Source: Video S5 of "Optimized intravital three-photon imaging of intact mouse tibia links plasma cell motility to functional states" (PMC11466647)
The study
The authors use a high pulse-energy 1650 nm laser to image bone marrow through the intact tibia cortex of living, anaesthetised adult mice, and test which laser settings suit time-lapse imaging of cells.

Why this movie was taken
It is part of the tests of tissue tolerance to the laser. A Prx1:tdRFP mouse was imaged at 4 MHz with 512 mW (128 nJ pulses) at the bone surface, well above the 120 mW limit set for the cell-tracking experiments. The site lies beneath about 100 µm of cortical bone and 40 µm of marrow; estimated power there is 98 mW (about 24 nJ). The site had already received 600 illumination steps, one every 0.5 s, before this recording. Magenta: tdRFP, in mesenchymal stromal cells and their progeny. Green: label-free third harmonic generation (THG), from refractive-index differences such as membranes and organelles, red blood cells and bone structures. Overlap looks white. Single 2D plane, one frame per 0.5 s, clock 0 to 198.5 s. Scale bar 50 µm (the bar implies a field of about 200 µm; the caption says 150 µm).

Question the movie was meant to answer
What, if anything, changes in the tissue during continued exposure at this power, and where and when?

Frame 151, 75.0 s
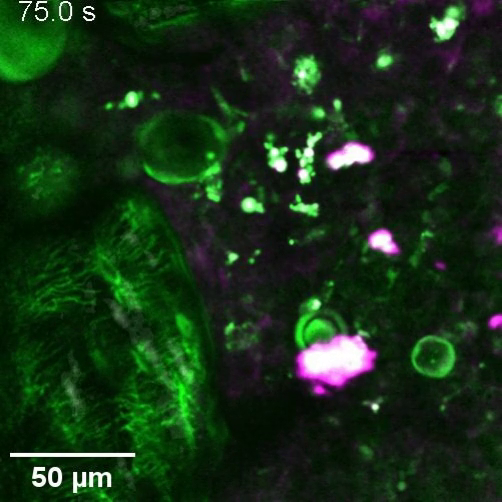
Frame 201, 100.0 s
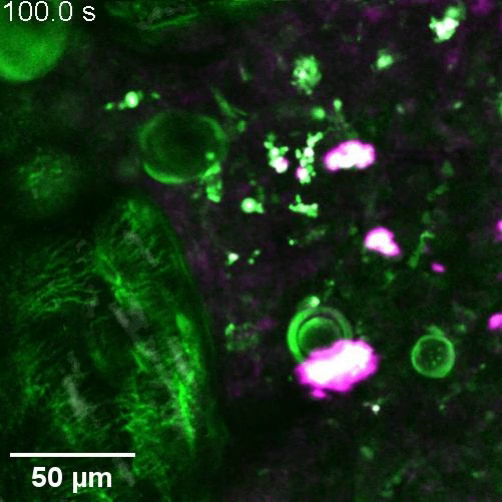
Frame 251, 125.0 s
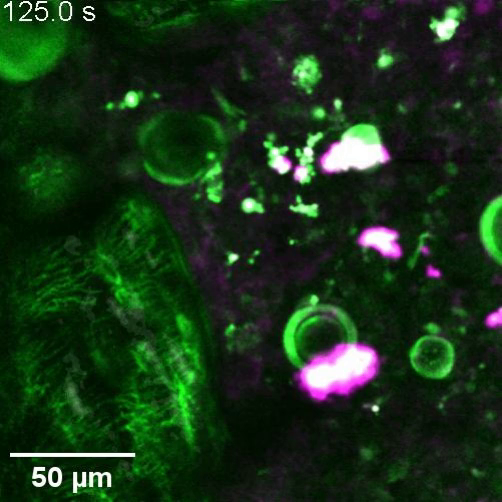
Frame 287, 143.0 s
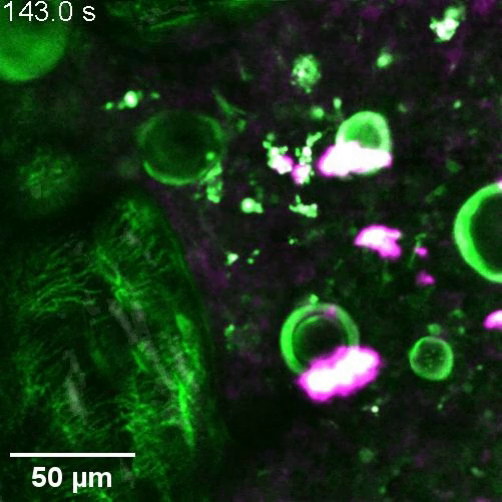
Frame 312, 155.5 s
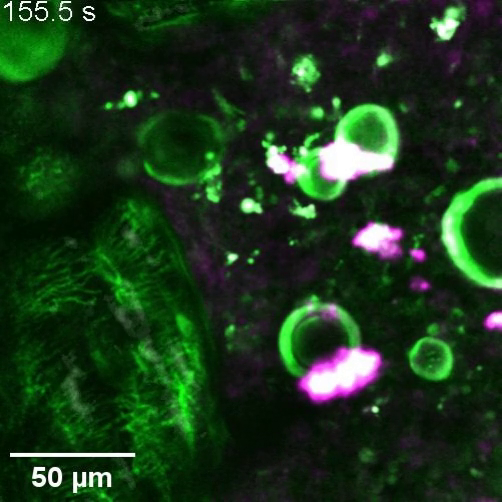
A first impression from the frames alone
Initially THG-dominated granular cells gain tdRFP-channel signal next to an injured body, while distant granular clusters do not. Seen: these clusters start almost purely THG-bright, gain tdRFP-channel edges from about 75-100 s and are strongly double-positive by 155 s. The change starts before the neighbouring dome appears at about 110 s. Inference: heat or reactive products from the neighbour may turn granule material into a fluorophore, or labelled material may have been taken up or pushed in. Either way, the altered state would pass from cell to cell before any visible rupture.

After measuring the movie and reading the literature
Laser damage lights up single granules in marrow
Under an over-strong imaging laser, a few granules in two granule clusters in mouse bone marrow slowly became bright in the red channel and grew; this looks like local laser damage, and the movie does not show that anything passed to them from the damaged body nearby.

What could not be tested comes first: no spectrum, z-stack, tdRFP-negative mouse or unsaturated data is available, so the cause of the red gain is not shown.

The gain itself is real in 2 of 2 named clusters. Bright-red area in the left cluster rose from 77 to 265 pixels between frames 101 and 276, and one granule of the right cluster followed the same course. It preceded the neighbour's dome at frame 225. Small granules in the same clusters kept their appearance, so drift of the whole plane is unlikely. Only some granules converted.

The first reader proposed that an altered state passes from the injured body to these cells. The evidence is mixed and does not support it. Against transfer: in the right cluster 93-95% of early gain lay on the side away from the body, and the mean red of its upper part did not rise. The H cluster, about 22 um from the body, did not convert, whereas the left cluster at about 20 um did. For some local influence: the left cluster gained on its facing side, and of eight clusters followed the three converters were the ones nearest to bright bodies; none of five others converted. The third converter was being pushed by a dome. Which of the two clusters changed first depends on the measure: left by mean red (frame 125 v 161), right by magenta-excess pixels (146 v 172). My point-by-point distance test (Spearman 0.14, n=64) is weak, since its body mask included part of the right cluster and points share clusters.

The 'tdRFP-positive body' is not a fixed source. It began as a small double-bright patch and grew sixfold by frame 226. A separate spot at (440,265) appeared from almost no signal. The simplest reading is that body, granules and spot are stages of one process, local laser damage. The paper describes white damaged areas and then bubbles for this movie; rising endogenous fluorescence is a published damage sign, and burning marks are known at 1650 nm. I put this at 65%, with neighbour influence at 17%.

The two clusters also grow toward each other and merge by about frame 276, which could mean a shared host cell. Why particular granules convert is unexplained.

At low power, wide-field granules do not gain (0 of 343, 0 of 325). The close-ups of Videos S3 and S4 show a few white foci at vessels; damage and arriving cells are both possible.

Left as new is a detail of reported photodamage: conversion starting at single granules, in two clusters of one movie.

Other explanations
(a) Influence from the neighbouring body (heat, reactive products) (about 17%). For: 3 of 3 converters are near bodies, 0 of 5 others; L gains on its facing side; some near magenta pixels in upper R from frame 209. Against: R gains first on its far side; upper R mean does not rise; H at a distance similar to L does not convert; the gap to the body stays dark (red 22-53) to frame 251. Dark gap does not exclude heat.
(b) Labelled material taken up or pushed in, or one tdRFP host cell holding both clusters (about 10%). For: L and R gain toward each other and merge by about frame 276 (gap minimum 25, 44, 83, 234 at frames 101, 201, 226, 276). Against: similar growth at a lone new spot. Not testable without a spectrum.
(c) Axial drift or overlap by a body coming into focus (about 7%). Against: neighbouring granules keep their appearance, but this is a single plane, so slow out-of-plane motion of one object is not excluded.
(d) THG bleed-through or clipping (about 1%): would not give magenta excess; clipping limits amplitudes.

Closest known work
Nearest: PMC11466647 (source, opened): white conversion in both channels, then bubbles, presumed microplasma. Left as new: only that single granules within 2 clusters convert while neighbours in the same clusters do not.
PMC4208781 (opened): cumulative rise of endogenous fluorescence from stable products during repeated multiphoton scanning, as a photodamage sign, including in vivo; different laser, no granule clusters or THG.
PMC8849342 (opened): 1650 nm high-pulse-energy imaging gives Ca2+ rise, then burning marks, above about 12 nJ at 50 um depth; no granule-level red gain found in the passages read.
PMC10939229 (opened briefly): photodamage monitoring in label-free microscopy; general.

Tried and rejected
First montage was misplaced, replaced by a check. Onset order: rejected as evidence because red-mean and magenta-pixel measures disagree. Point-level distance test: downgraded because the body mask included part of the R cluster and points are not independent. Initial THG/red as predictor: no relation, but green is clipped. Frames after 290: rejected for R, dome overlies it. CD19 movie (mmc12) as control: rejected, 43 of 471 peaks 'gain' with cells moving. Searches found no closer granule-specific report.

